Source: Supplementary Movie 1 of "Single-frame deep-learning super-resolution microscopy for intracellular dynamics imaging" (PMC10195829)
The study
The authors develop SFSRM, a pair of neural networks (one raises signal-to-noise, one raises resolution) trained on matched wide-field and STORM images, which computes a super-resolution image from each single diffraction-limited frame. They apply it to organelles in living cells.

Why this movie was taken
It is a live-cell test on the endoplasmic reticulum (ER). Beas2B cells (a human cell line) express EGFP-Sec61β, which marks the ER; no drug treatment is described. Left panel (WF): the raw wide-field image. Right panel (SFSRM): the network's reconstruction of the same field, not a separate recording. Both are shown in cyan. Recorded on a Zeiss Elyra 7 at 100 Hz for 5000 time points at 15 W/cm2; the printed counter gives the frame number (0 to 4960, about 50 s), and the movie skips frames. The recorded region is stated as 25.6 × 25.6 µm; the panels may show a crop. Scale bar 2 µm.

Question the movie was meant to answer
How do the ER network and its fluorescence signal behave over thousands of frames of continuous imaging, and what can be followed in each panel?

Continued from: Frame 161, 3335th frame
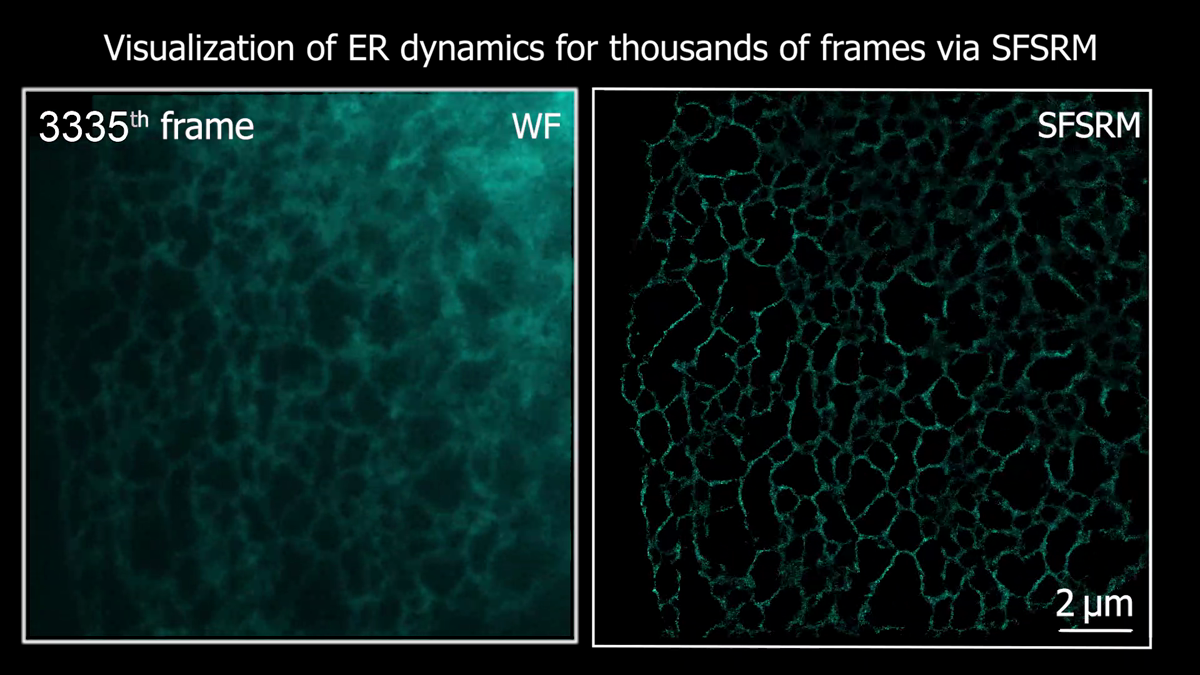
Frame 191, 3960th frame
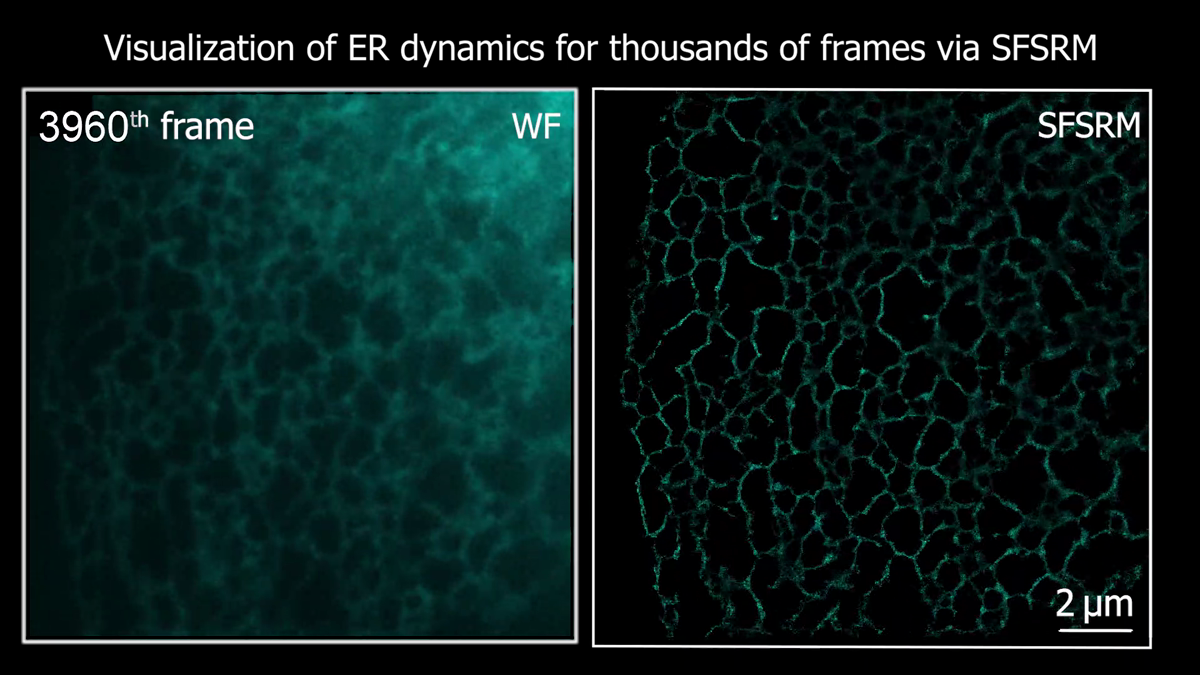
The ER gathers and then disperses signal in its thicker region over these 6.25 s, while the thinner web mostly rearranges around persistent spaces. The broad Sec61β patch toward the upper corner sharpens within about 2 s into a bright, pointed wedge, holds that form past mid-interval, then spreads and dims. Membrane may be bunching into a small sheet or dense tubule cluster and then relaxing into mesh. The adjacent ER-free space was already open and still has good contrast after the wedge fades, so a simple focus change fits poorly, though ER moving vertically within the patch remains possible.

Interior to the round mid-field gap, a curved Sec61β-rich strand emerges by about mid-interval and comes to bound a new rounded space in the raw signal. A tubule probably slid or bent around the cytosol there, or around an unlabelled organelle.

The tall mid-field gap and its round neighbour stay side by side, so this part of the scaffold outlasts many nearby meshes. Toward the cell edge, a small closed ring stands out by the end in both panels, probably formed by tubule sliding or fusion, though neither was resolved. The upper-margin loop persists, and Sec61β signal still traces a connected mesh at about 40 s.

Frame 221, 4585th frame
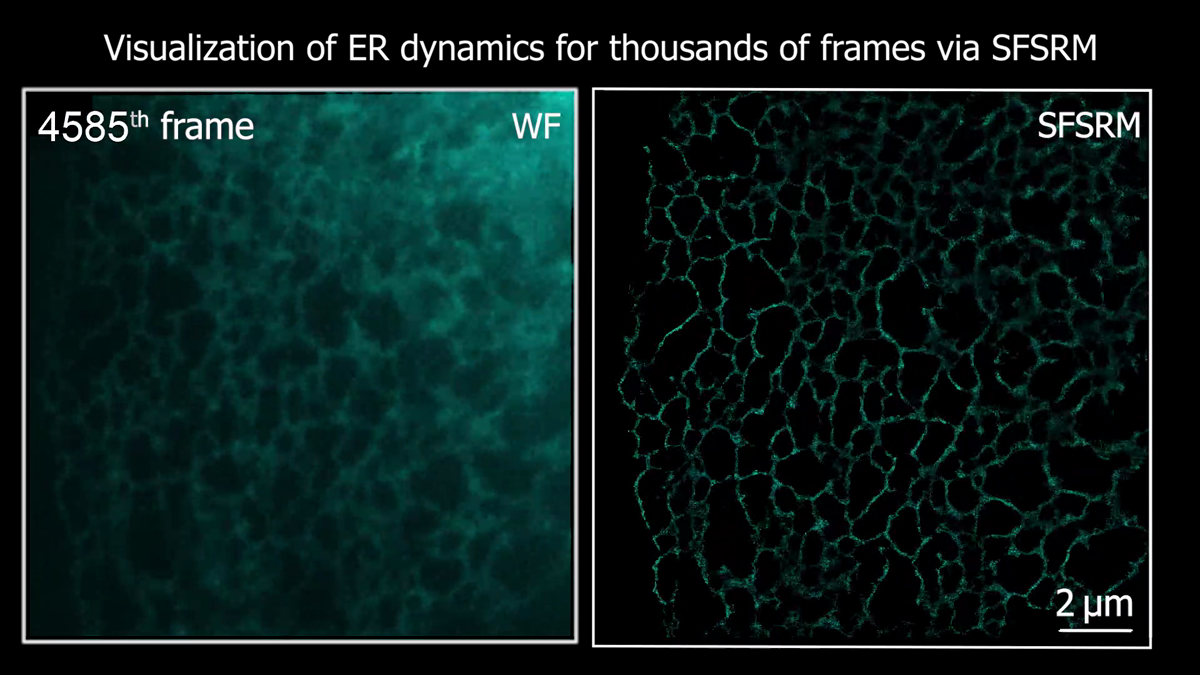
The ER keeps re-edging spaces in its thicker region over these 6.25 s, while the mid-field scaffold holds. The last clear part of the former large interior space fills with diffuse Sec61β signal by mid-interval. By contrast, the ER-free space below the brightest Sec61β area deepens and stays open to the end. The patch beside it does not regain its earlier point; a small bright spot on the rim of the gap stands out instead, then fades. Opposite changes in neighbouring spaces argue against a whole-field focus shift, though local vertical movement could contribute.

Interior to the tall gap and its round neighbour, the curved Sec61β-rich strand persists and sharpens around its rounded space, and the round neighbour itself enlarges from about 0.6 to 0.8 µm². Junctions bordering it have probably slid apart.

Lower along the cell edge, the tall space broadens from early in the interval and remains wide, while the small ring noted last time no longer stands out. The upper-margin loop keeps its outline in both panels, although weak raw signal leaves the small meshes around it uncertain. At about 46 s, Sec61β still traces the mesh.

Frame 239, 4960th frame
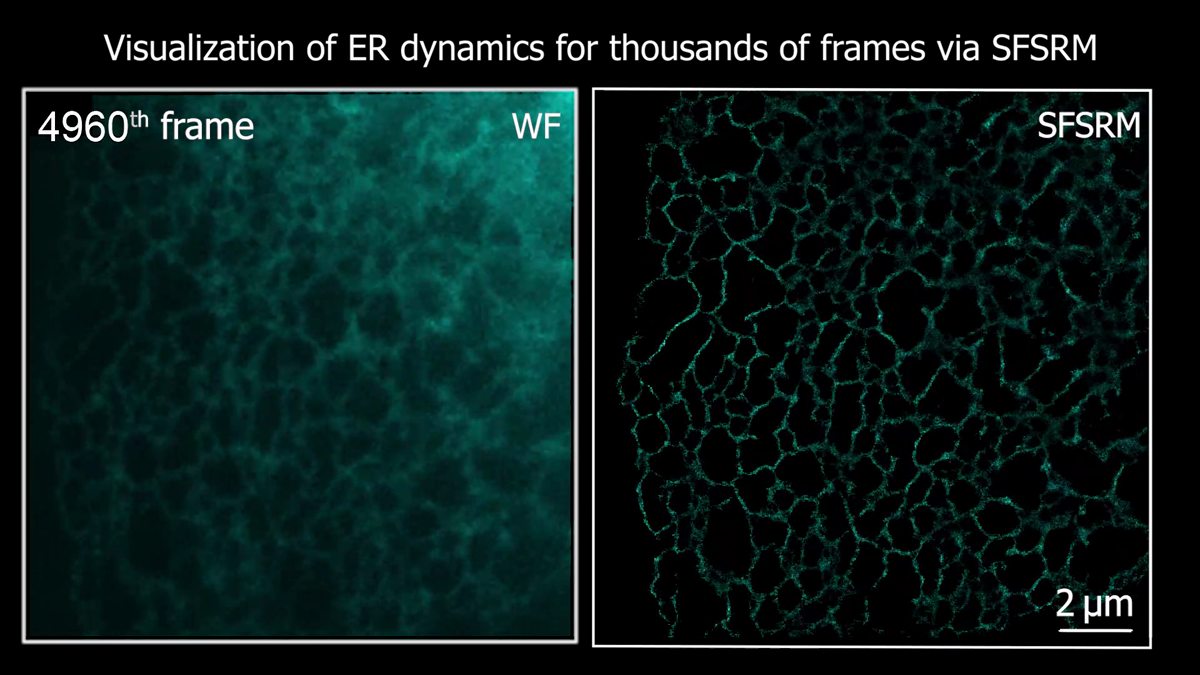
The ER holds most of its spaces over these 3.75 s, with only local re-edging in the thicker region. The ER-free space below the brightest Sec61β area stays open to the end at about 1 µm², losing only a little contrast, although the reconstruction now places a few strands near its rim. The bright patch beside it narrows to a compact block. Tubules are probably sliding at its borders, though vertical movement could look similar.

At mid-field, the junction under the tall gap and its round neighbour remains a bright triangle, as it has for about 20 s, without a further gain in signal. Three-way junctions are themselves small triangular sheets (PMC5021524), so an enlarged one is plausible, as is overlap of several tubules. The curved strand still bounds its rounded space, and a bright spot on its lower side strengthens late.

The closed loop at the upper margin is still there.

At about 50 s, raw Sec61β signal is down by roughly a third in displayed brightness, yet the mesh is not erased. The reconstruction has hardly dimmed, so its brightness does not report fluorophore loss. Large spaces can be followed in both panels, but fine edge connections mainly in the reconstruction, where they are least certain.

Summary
The ER in this Beas2B cell is a connected web of membrane tubules and, probably, small sheets. From other work, curvature proteins, atlastin-driven fusion and motors or microtubule tips shape and rearrange such webs. EGFP-Sec61β shows where the membrane lies, not which of these is acting. Over the first 0.4 s tubules mostly flexed; by 3.75 s small meshes in the thicker region were merging, while edge polygons kept their places. From about 4 to 12 s Sec61β-rich patches dispersed or gathered and ER-free spaces opened and filled. A strand subdivided a mid-field gap from about 15 s and by 23 s had become that gap's outer wall. The large edge polygon shrank to under half its area around 23 s and recovered by 29 s. The large interior space stayed near 1 µm² for about 25 s, was then divided by a strand that replaced a free-ended stub, and had filled by about 43 s. A wedge-shaped patch formed and spread once, between 33 and 40 s. Tubule sliding, junction merging and perhaps growth with fusion probably explain much of this, but vertical movement remains an alternative in the thicker region.

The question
The movie answers this partly. The ER stays a traceable, continually remodelling web for 50 s, without measurable drift of the field. In displayed brightness above background, raw Sec61β signal falls about a tenth in the first 0.4 s, about a fifth by 8 s and about a third by 50 s, evenly across the field early on; true fluorescence is not known because display scaling is not stated. The reconstruction loses only about 7% of its mean brightness, so it hides this fading. Bleaching does not end tracking. In wide-field, large spaces, bright patches and many thicker strands can be followed. The reconstruction separates narrow polygons and junctions, especially toward the cell edge, but has gaps there and faint strands in the thick region. Because it derives from the same images, it cannot independently confirm fission, fusion or loose ends.

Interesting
First, a stub projected into the large interior space for over 10 s before a strand crossed it at about 25 s. A stalled tubule may finally have fused with the far wall, since new tubules in COS-7 cells grow at about 1 µm/s and often stop and retract (PMC11494354), or another strand may have slid in. The partition is clear in both panels; the cause is not. Another movie of this study is captioned as showing a moving mitochondrion pulling out an ER tubule. Co-label microtubules and mitochondria here and image fast volumes.

Second, a mid-field pair of gaps kept its place from about 6 s to the end, despite nearby remodelling. Stable microtubules or membrane contacts might anchor its junctions. I am fairly confident of the persistence but only guessing at anchoring. Label microtubules, track junctions, then depolymerise them acutely.

Third, the junction below that pair is a bright triangle from about 29 s to the end. Three-way junctions are small triangular sheets into which lunapark moves (PMC5021524), so an enlarged junctional sheet is possible, but overlapping tubules are equally plausible. Confidence is low. Label lunapark and a luminal marker, and check the shape with live STED or correlative electron microscopy.

